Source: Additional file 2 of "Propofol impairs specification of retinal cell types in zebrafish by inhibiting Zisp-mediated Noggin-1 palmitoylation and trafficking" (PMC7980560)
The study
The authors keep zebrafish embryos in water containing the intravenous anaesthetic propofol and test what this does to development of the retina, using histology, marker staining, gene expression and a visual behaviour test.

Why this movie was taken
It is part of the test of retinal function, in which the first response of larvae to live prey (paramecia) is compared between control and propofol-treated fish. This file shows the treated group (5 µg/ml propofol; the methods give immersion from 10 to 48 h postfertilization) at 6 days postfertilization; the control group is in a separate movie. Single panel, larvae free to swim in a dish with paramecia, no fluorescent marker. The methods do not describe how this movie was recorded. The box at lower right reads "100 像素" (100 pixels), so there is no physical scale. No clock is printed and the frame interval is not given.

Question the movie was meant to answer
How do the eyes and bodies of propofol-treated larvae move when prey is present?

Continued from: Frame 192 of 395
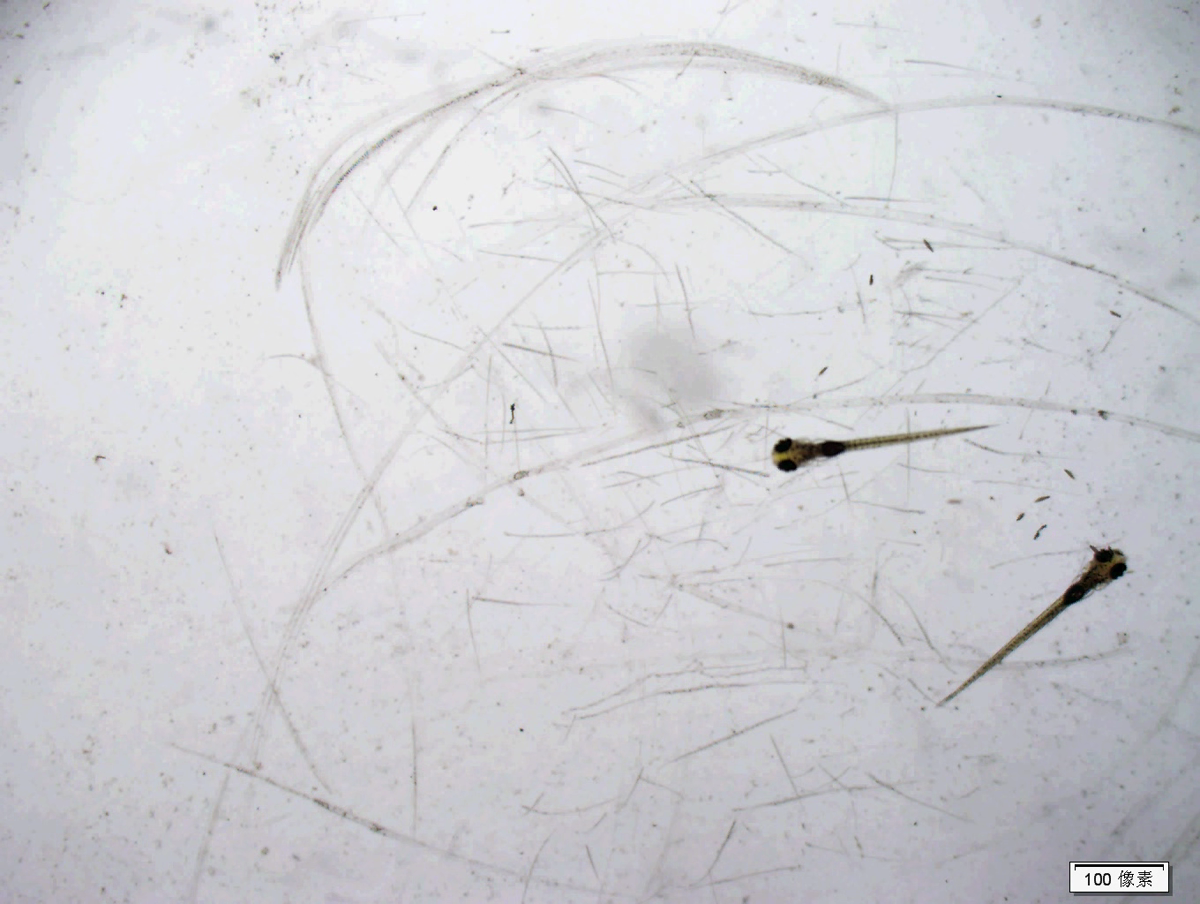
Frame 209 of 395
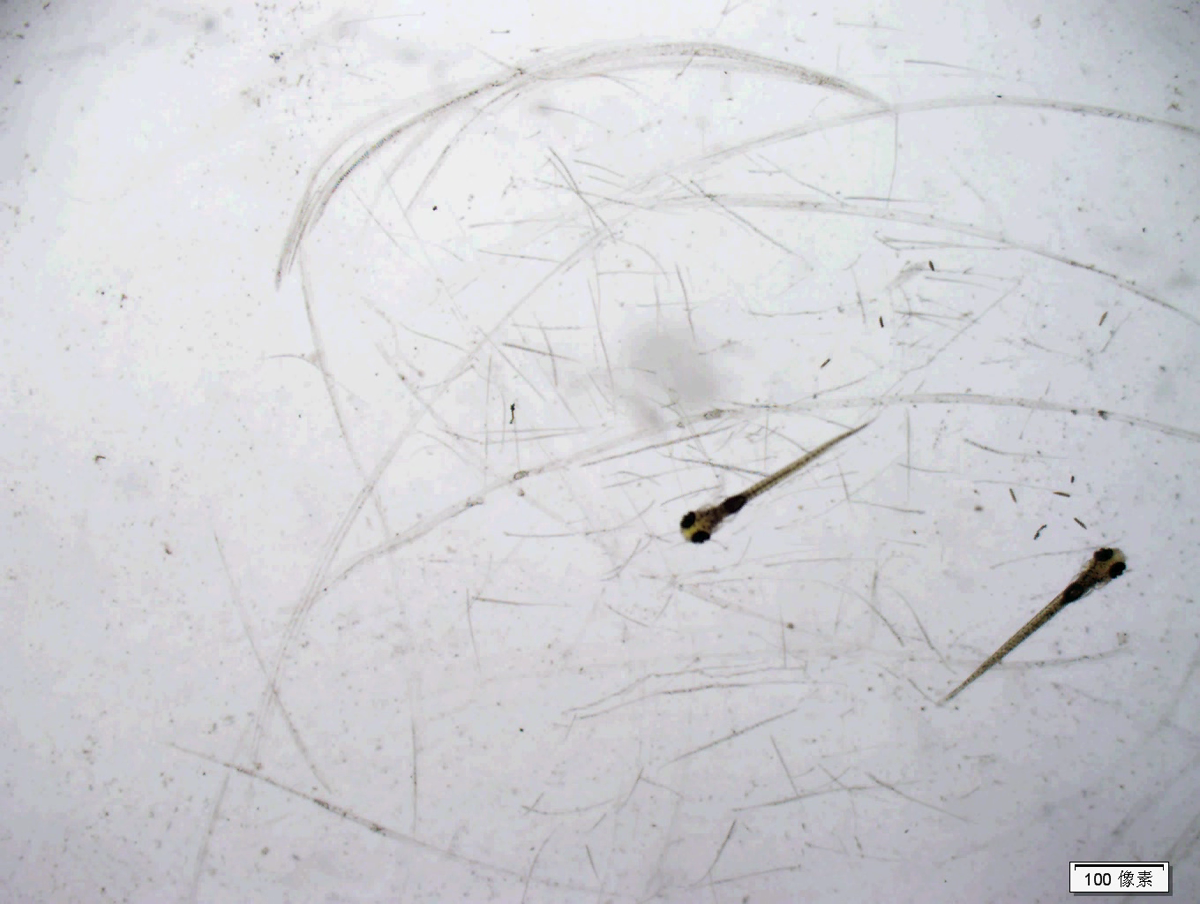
The second larva fires another short bout, so its spinal and hindbrain circuits keep producing discrete swims separated by glides. Early in the interval it swings roughly 20 to 25 degrees to its left and advances over a third of a body length. It then coasts with a straight trunk, slowing as drag takes over. The bending itself falls between frames. The turn is modest, unlike the earlier C-bend, but the nearest paramecium lies behind it on the right and none is visible close ahead, so this is probably exploratory steering rather than a hunt.

The first larva remains still while the paramecium at its left eye moves off to roughly a fifth of a body length, probably back within useful view. Others circulate a little farther out on the same side, yet no turn follows, again fitting poor visual drive or low hunting motivation. One dark object there never moves and is probably debris, so earlier prey counts may be slightly high.

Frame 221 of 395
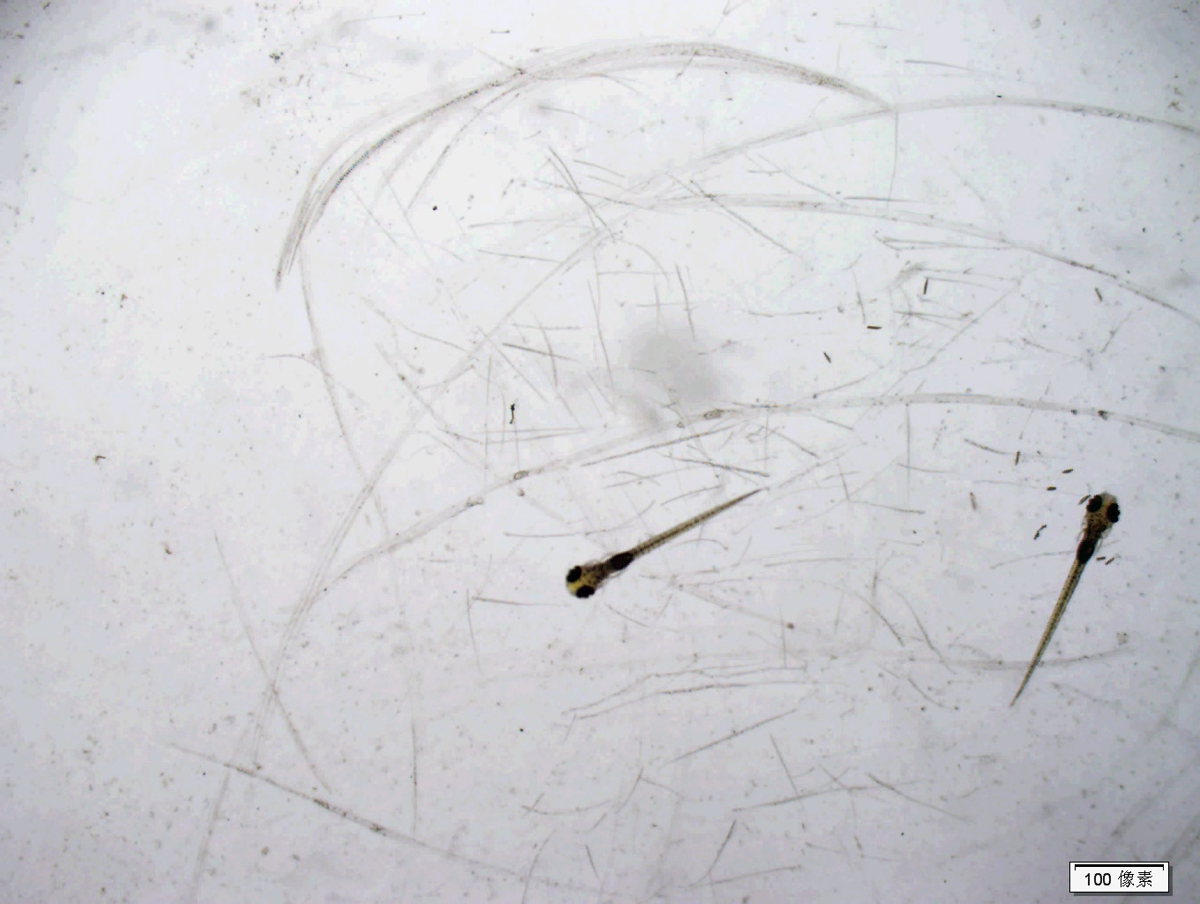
The first larva makes its clearest swim bout yet, showing that its spinal circuits can drive propulsion as well as a turn. After a still start it bends its trunk to the left, with the tail tip curving back the other way as a bending wave would. It then straightens and ends about a quarter of a body length ahead, turned roughly 25 degrees left.

Its eyes swing left together with the body: the right eye rotates nasally by about 20 degrees while the left rotates temporally by nearly 15, a conjugate gaze shift toward the side where most nearby paramecia lie. That makes visual orienting possible. Yet total inward tilt ends only near 30 degrees, so the eyes do not converge for a hunt, most of those prey still sit well off to the left, none is squarely ahead, and no strike follows. Paramecia lie against the head, so touch could have triggered the bout, as could spontaneous swimming. A severe motor deficit now looks less likely in this fish; weak vision or low motivation remain open.

The second larva makes two short forward advances separated by a near-still hold, changing heading only slightly. Its eyes stay unconverged and no prey is visible ahead, so this is probably routine swimming.

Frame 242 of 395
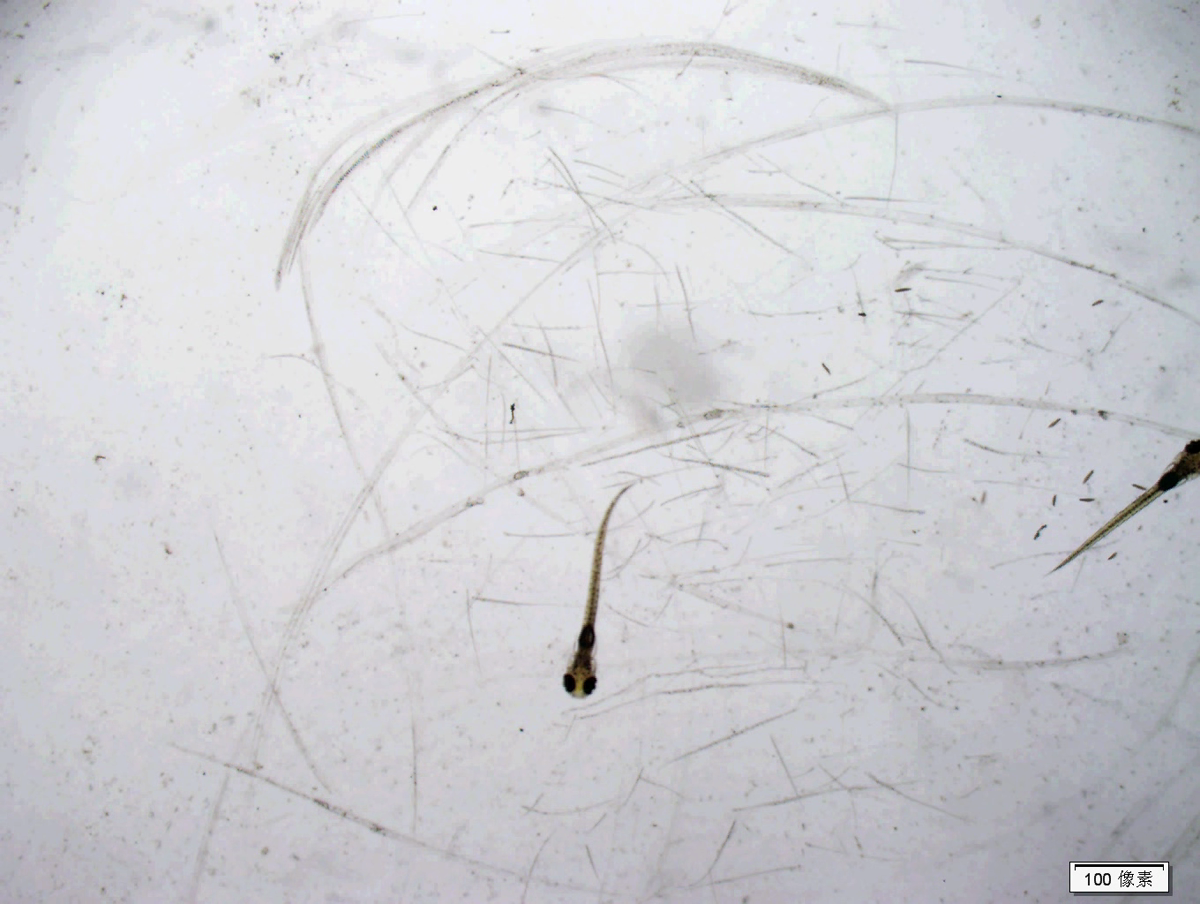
The first larva now swims away from its prey, weakening the earlier idea that its left turn began a hunt. After holding still beside the paramecia, it swings roughly 25 degrees to its right and advances more than a third of a body length. It then glides on more slowly with a straight body. Most paramecia are left on its left or behind it, without a strike. Spontaneous swimming is probable, although two paramecia lay against its right flank and touch could have contributed. Its head reaches the edge of view, so its eyes can no longer be judged.

Slightly later, the second larva ends a slow glide and near-still hold with a left turn of 50 to 55 degrees. Its tail curls strongly to the left, indicating one-sided trunk muscle contraction, then uncurls as the fish moves ahead. With no prey visible nearby, this is probably exploratory turning. The two bouts occur at different times, arguing against a single shared trigger.

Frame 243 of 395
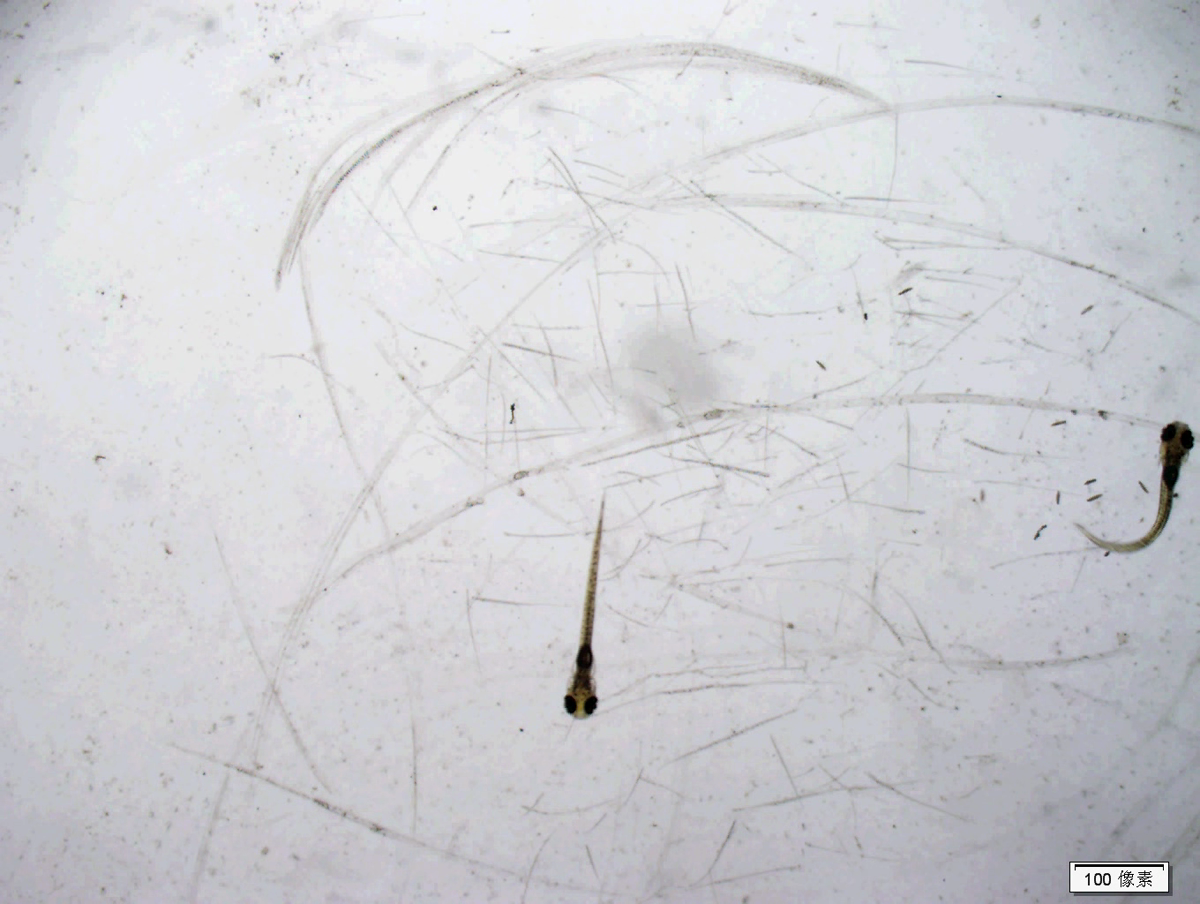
The first larva is caught partway through a vigorous left turn. Its trunk and tail form a deep left bend, with the far tail curling forward, so muscle on that side is probably contracting strongly under hindbrain and spinal drive. Its head has swung about 40 degrees left and hardly advanced, while the paramecia have barely shifted, so the turn is fast relative to their swimming.

The turn is toward the side with most prey, but those paramecia remain beside or behind the head, with none close in front. In normal larvae, prey-orienting bends are usually finer and concentrated near the tail tip, so this looks more like an escape or large reorientation. Paramecia close to its flank make touch possible. The eyes are back in view with about 35 degrees of total inward tilt, close to the resting range, so there is no hunting convergence.

The second larva straightens its tail and coasts about a tenth of a body length. Its bout overlaps this new turn, so a shared disturbance is harder to exclude than I suggested, although it began turning first.

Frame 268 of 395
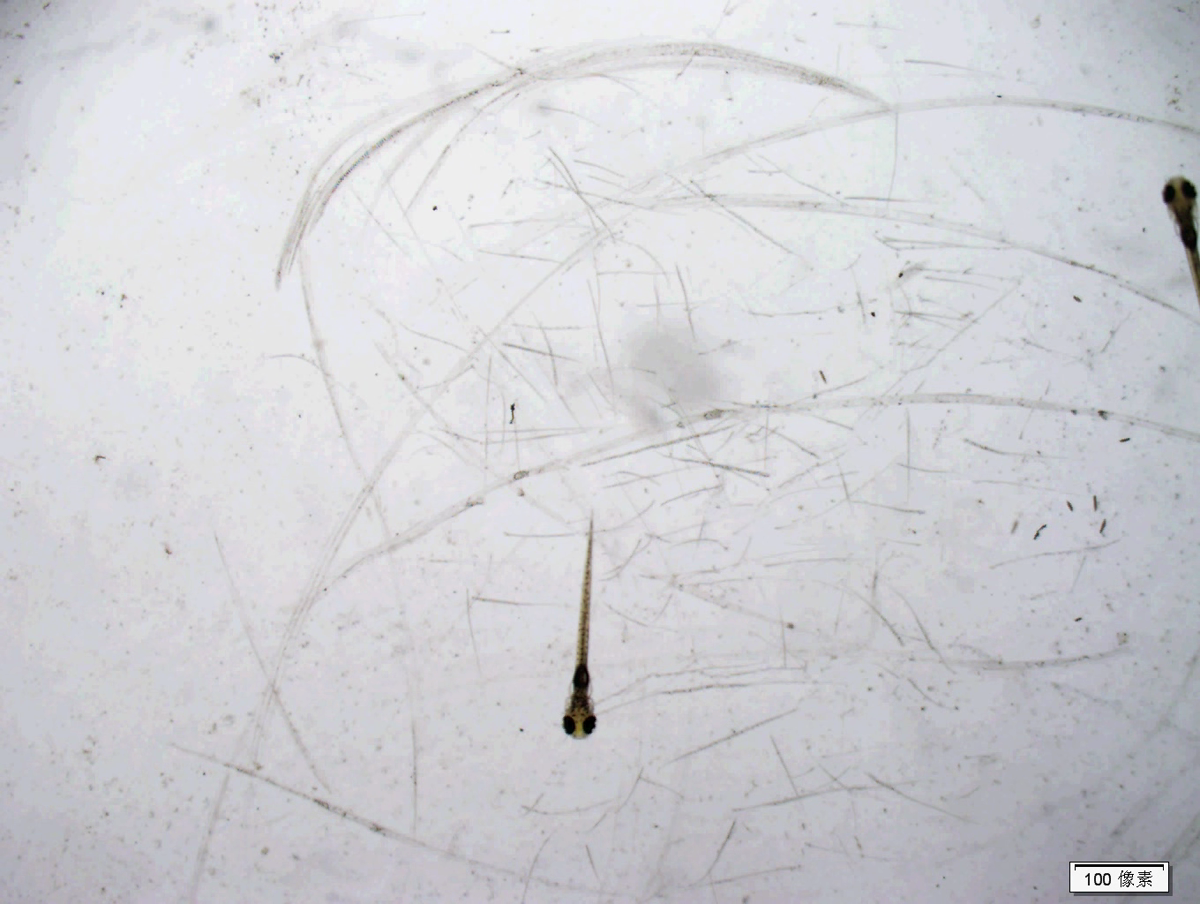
The first larva's left bend ends in propulsion that carries it away from its prey. It straightens within a few frames and shoots forward until only its tail is in view. The tail lies to the right of the head's earlier direction, so part of the left swing is undone, perhaps by a counterbend between frames. It then barely advances, with its straight tail coasting. This burst and glide fits an escape or vigorous routine swim, without proving either.

A second bout follows: its head reappears about 30 degrees farther left, then drifts forward ever more slowly. Just before this bout a paramecium swims up and lies against its tail, so touch may have prompted it, as may spontaneous drive. I take it to be the same fish, though its head was out of view. Hindbrain and spinal circuits therefore still produce repeated bouts, but most of the paramecium cluster is left well over a body length behind and no prey is visible close ahead. Its eyes are unconverged, at 25 to 30 degrees of total inward tilt.

The second larva only finishes its glide, about a tenth of a body length, with its eyes also unconverged. Its lack of response to the first fish's later bout argues against a shared trigger for that bout.

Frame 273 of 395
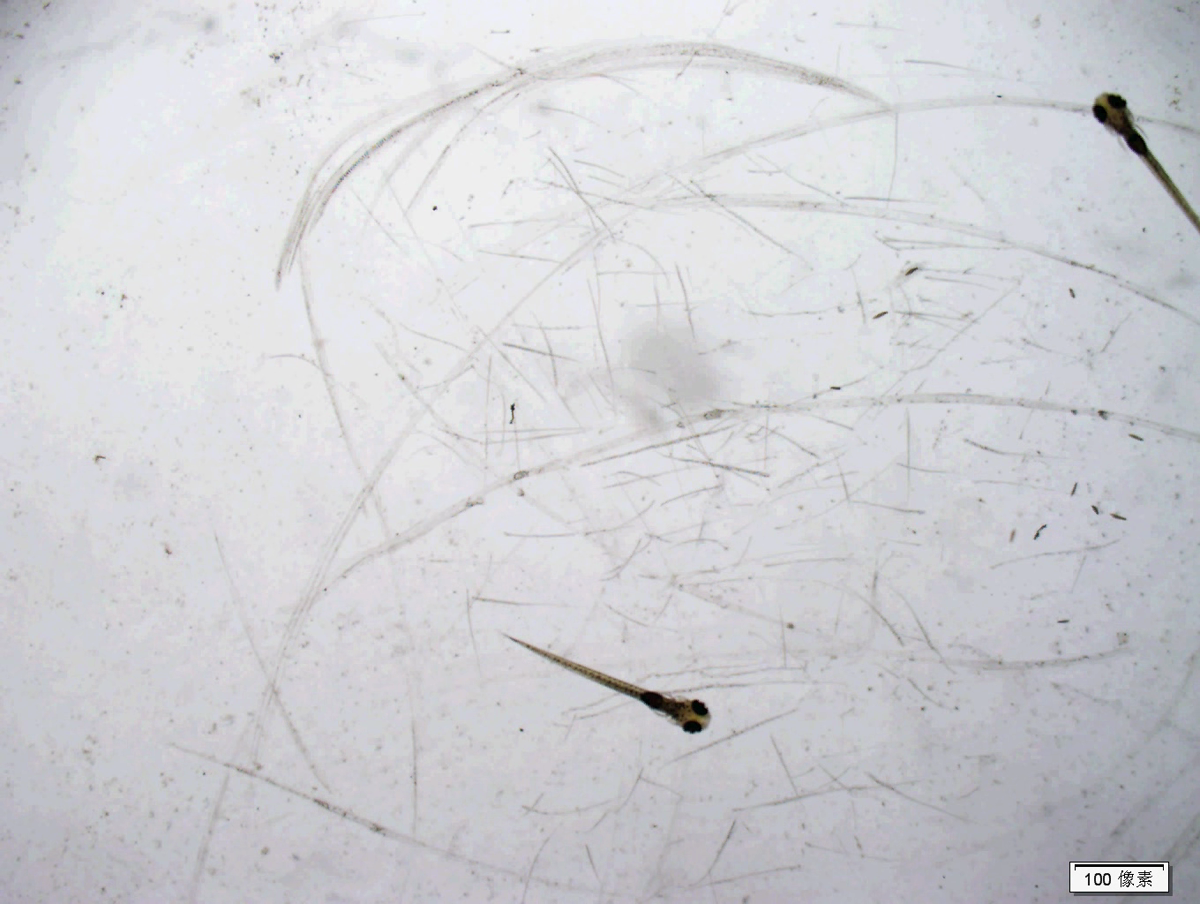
Both larvae now fire a single bout in turn, so spinal and hindbrain circuits keep generating swims without any visible hunt. The second larva goes first. In one step it turns roughly 65 degrees left and advances about half a body length, its tail in a shallow S with the tip curving opposite to the middle. This fits a wave of alternating trunk muscle contraction, the end of a routine turn. The tail soon straightens and the fish coasts only slightly as drag takes over.

The turn brings it toward the side where the paramecia lie, but the nearest is about one and a half body lengths off and still to its left. Its eyes rise only to about 35 degrees of total inward tilt and it makes no strike, so visual orienting is poorly supported.

The first larva stays nearly still through that bout, then jumps about half a body length forward, turning roughly 25 degrees left. It ends straight with unconverged eyes and no prey visible ahead, so spontaneous exploration is probable. The delay gives no sign of a shared trigger, although a slow response to one cannot be excluded.

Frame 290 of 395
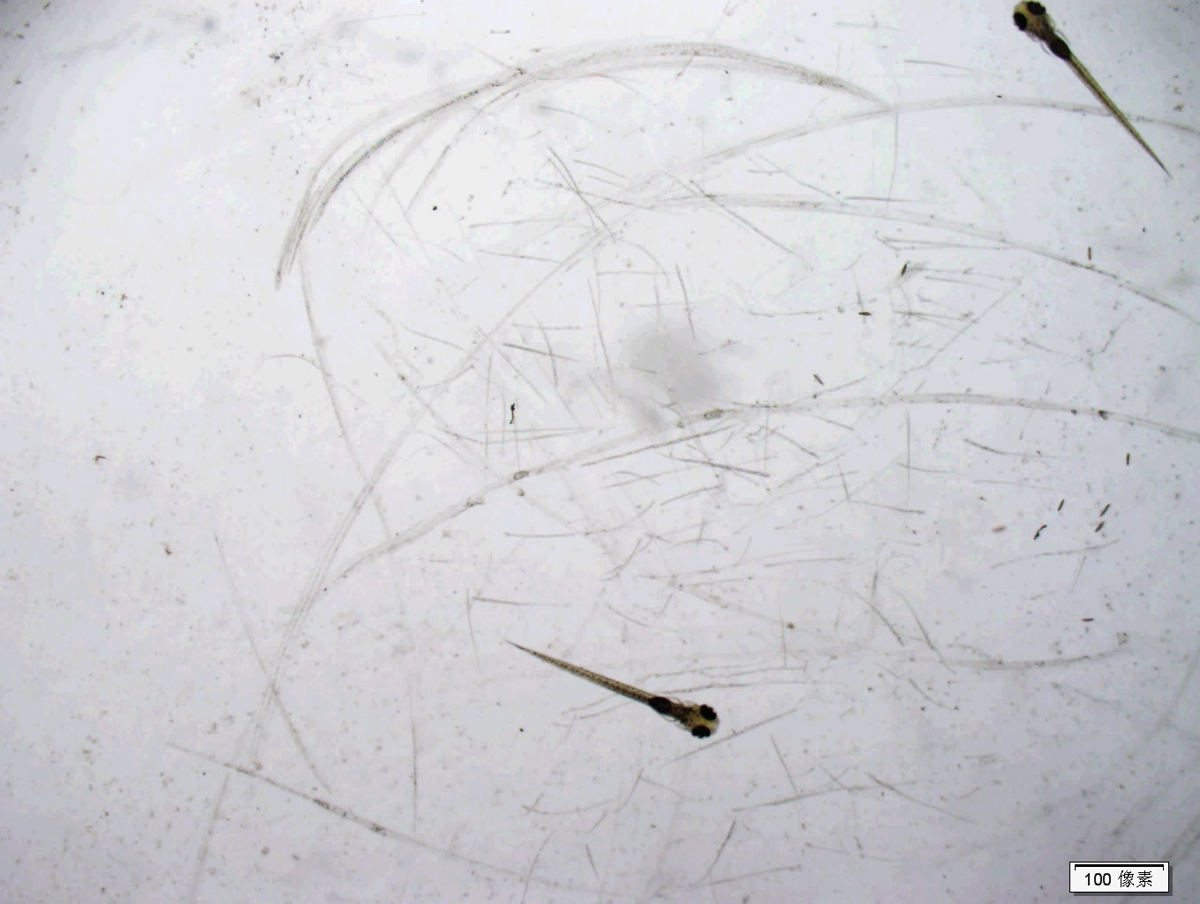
The first larva ends a slow glide with another swim bout, moving forward without turning toward prey. While its trunk stays fairly straight, the rear half of its tail hooks strongly to the right, so muscle there is probably contracting on that side under spinal drive. The fish then advances about a third of a body length while the hook relaxes toward the tip, and coasts out straight.

In normal larvae, tail-end bends with little head movement can belong to prey tracking. Here the heading ends within a few degrees of where it began, every visible paramecium lies behind or to the left, and the eyes keep about 36 degrees of total inward tilt, below the hunting range of the control larva. One beat of a routine forward swim is therefore more likely, although prey beyond the edge of view cannot be excluded.

The second larva only drifts a few hundredths of a body length with a straight tail and unconverged eyes. It does not follow up its earlier turn toward the paramecia, which weakens visual orienting as its cause, though at this distance prey is a weak stimulus.

